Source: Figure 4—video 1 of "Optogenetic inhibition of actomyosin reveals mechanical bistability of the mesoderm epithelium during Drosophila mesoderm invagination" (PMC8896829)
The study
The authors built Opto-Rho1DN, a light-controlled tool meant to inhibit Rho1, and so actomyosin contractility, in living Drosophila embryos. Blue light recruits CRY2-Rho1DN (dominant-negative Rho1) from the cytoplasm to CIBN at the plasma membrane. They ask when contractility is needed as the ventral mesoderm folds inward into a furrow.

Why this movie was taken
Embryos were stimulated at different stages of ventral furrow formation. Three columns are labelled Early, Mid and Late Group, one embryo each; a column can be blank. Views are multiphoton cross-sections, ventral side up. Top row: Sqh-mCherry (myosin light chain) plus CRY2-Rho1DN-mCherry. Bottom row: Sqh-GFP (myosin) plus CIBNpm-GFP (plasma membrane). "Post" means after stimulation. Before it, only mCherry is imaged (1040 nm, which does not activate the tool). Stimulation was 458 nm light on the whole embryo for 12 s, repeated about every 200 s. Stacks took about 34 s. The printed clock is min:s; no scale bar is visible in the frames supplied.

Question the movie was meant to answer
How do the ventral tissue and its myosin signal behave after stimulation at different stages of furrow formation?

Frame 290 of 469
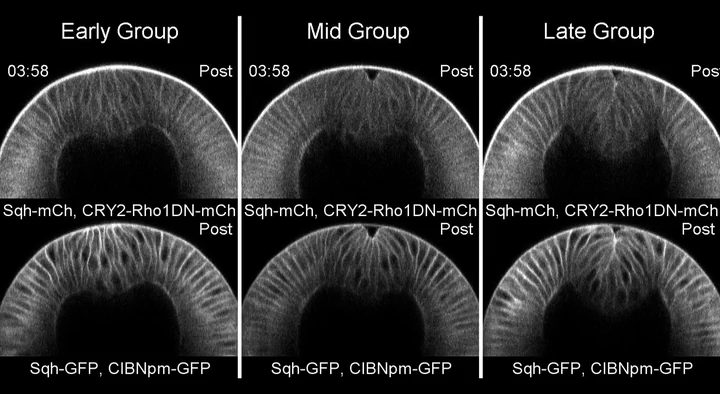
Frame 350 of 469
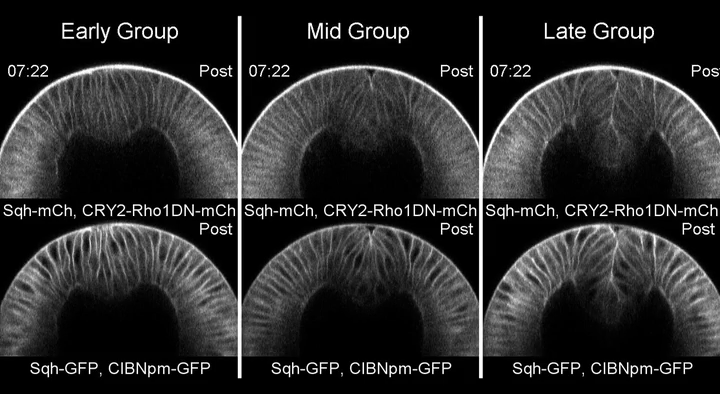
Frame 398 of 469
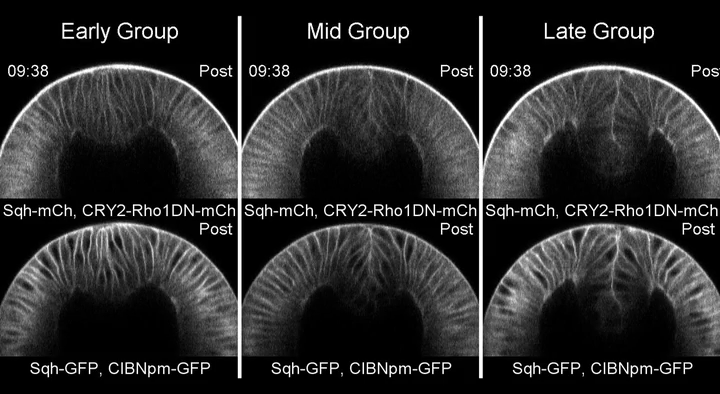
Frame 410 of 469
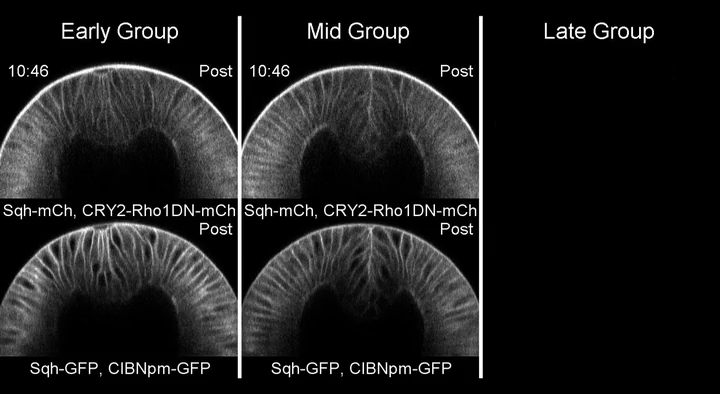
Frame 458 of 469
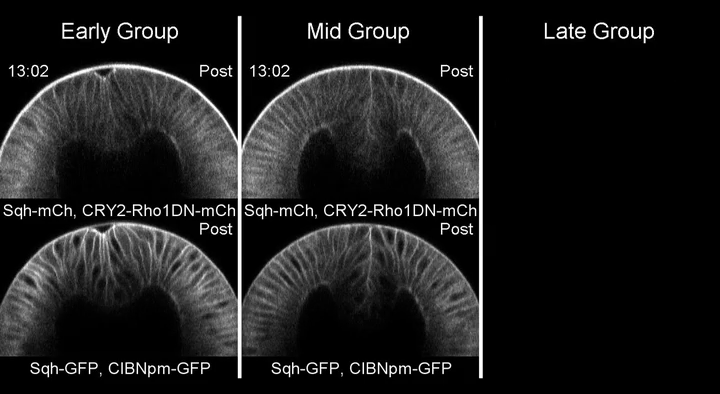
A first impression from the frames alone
A relaxed Early mesoderm forms a second notch while Rho1DN still appears to be at the membrane. The first dent is gone by about 02:16 and the tissue stays unfolded for several minutes. The midline then flattens by 10:46 and becomes a bright-floored V notch by 13:02, while lateral membranes stay outlined in the CRY2-Rho1DN channel. Possible causes are escape of apical Rho1 activity from inhibition, slow buckling under in-plane compression, or a drop in apical Rho1DN that lateral outlines would not reveal. Each would limit the reading that early inhibition simply blocks folding.

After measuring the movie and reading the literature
Relaxed fly embryo starts folding again later
In the one early-stage embryo shown, a light-activated block of contractility flattens the first fold and a new dent forms at the same place about eleven minutes later; the source paper already reports such delayed folding in five of eight early embryos.

Two tests that the causal reading needs cannot be run here: myosin and membrane share the green channel, and apical Rho1DN is hidden by surface glare. What follows on cause is therefore inference.

The Early embryo, one of one shown, does fold, relax and begin to fold again. Its midline apices lie 8 pixels deep after stimulation, rise to 3 pixels by 03:58, and sink to 8 pixels at 10:46 and 12 pixels at 13:02. In mCherry, a gap ratio stays near one from 01:42 to 10:46, then falls to 0.29 in four successive updates; two control windows beside it do not change, and the same measure finds the Mid embryo's known notch and its closure. The second dent sits above the same narrow cells. Lateral membranes remain outlined in the Rho1DN channel.

Some measurements go the other way. The mCherry ratio misses the first dent at 00:34. Tissue texture shows its lowest match (0.79) between 09:38 and 10:46, as the notch appears, so a small section shift is not excluded, though deepening continues while the match is good. The brightness of the notch floor does not demonstrate returning myosin.

The source paper already reports the result. All Early embryos relax, and five of eight invaginate after a prolonged delay, with modest apical myosin return about 10 minutes after stimulation; three of eight do neither. The depth curves are plotted in Figure 4b. The group is defined by the first four minutes alone, so later refolding fits the label. The authors state that it is unclear why myosin reappears while Rho1DN remains at the membrane, which is the first reader's puzzle.

The best explanation is that this embryo belongs to the refolding type, with partial return of contractility in midline cells, which relax least, perhaps helped by ectoderm still moving ventrally. The link between myosin return and refolding is an association across eight embryos. It does not exclude buckling, and fading of the tool at the apex remains possible, although a related tool leaves the membrane with a half-time near 9 minutes against pulses every 200 seconds.

The other movies are too short to test repetition. One leftover, a basal bulge growing before the apical notch, rests on one embryo, one channel and two of three thresholds; I would not build on it. The movie observation is sound, and nothing in it is new beyond the source paper.

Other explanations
1) Buckling under compression without myosin return: about 10%. For: ectoderm still moves in 7 Early embryos, and this movie does not demonstrate myosin return. Against: 3 of 3 non-refolding Early embryos had no myosin return; with stimulation at the onset of constriction, ectoderm moved but no furrow formed by 10:16 (N=3). Those two results are associations; neither excludes buckling later or in a more constricted embryo.
2) Loss of apical Rho1DN between pulses: about 15%, and it could be the cause of the main reading rather than an alternative. Against: pulses about every 200 s, lateral outlines kept to 13:02, a CRY2-CIBN tool with membrane half-time near 9 min, and strong Rho1DN midline outline at 10:11 in one whole-embryo example. Not excluded: apical mCherry is hidden by glare and mixed with Sqh-mCherry, and lateral contrast falls somewhat after 06:14.
3) Shift of section, or a furrow spreading from another level along the body: about 7%. For: lowest texture correlation (0.79) at 09:38-10:46. Against: deepening continues with correlation 0.86-0.95, same cell bundle. Other levels cannot be seen in this movie.
4) Noise or display artefact: under 2%; both channels show it and two control windows do not.

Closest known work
PMC8896829 (opened): same experiment, same result, with counts, timing, myosin and the same open question; nothing in the finding is left as new. PMC9081377 (opened at passages): same group; damaging the ectoderm pauses invagination at the transition stage; a delay by another perturbation, without relaxation and refolding. PMC4683098 (opened at passages): CRY2-OCRL depletion of PI(4,5)P2 stops or reverses furrowing, reversible with half-time near 9 min; no delayed second furrow in the passages read. PMC9187723 (opened at passages): embryo-scale buckling; the single passage returned does not address Rho1DN or refolding.

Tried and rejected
Dark-pixel area: missed the first dent and was polluted by printed labels in GFP; replaced by fitted floor depth and a gap ratio with control windows and the Mid notch as a known case. Apical floor brightness as a myosin readout: mixed with membrane label, near-saturated, noisy, and 204 while relaxed at 03:58. GFP basal boundary: unstable. Apical Rho1DN: glare and Sqh-mCherry overlap. Figure 1 videos: too short. Section shift: tested by side-tissue texture correlation, mostly against, one low value of 0.79.

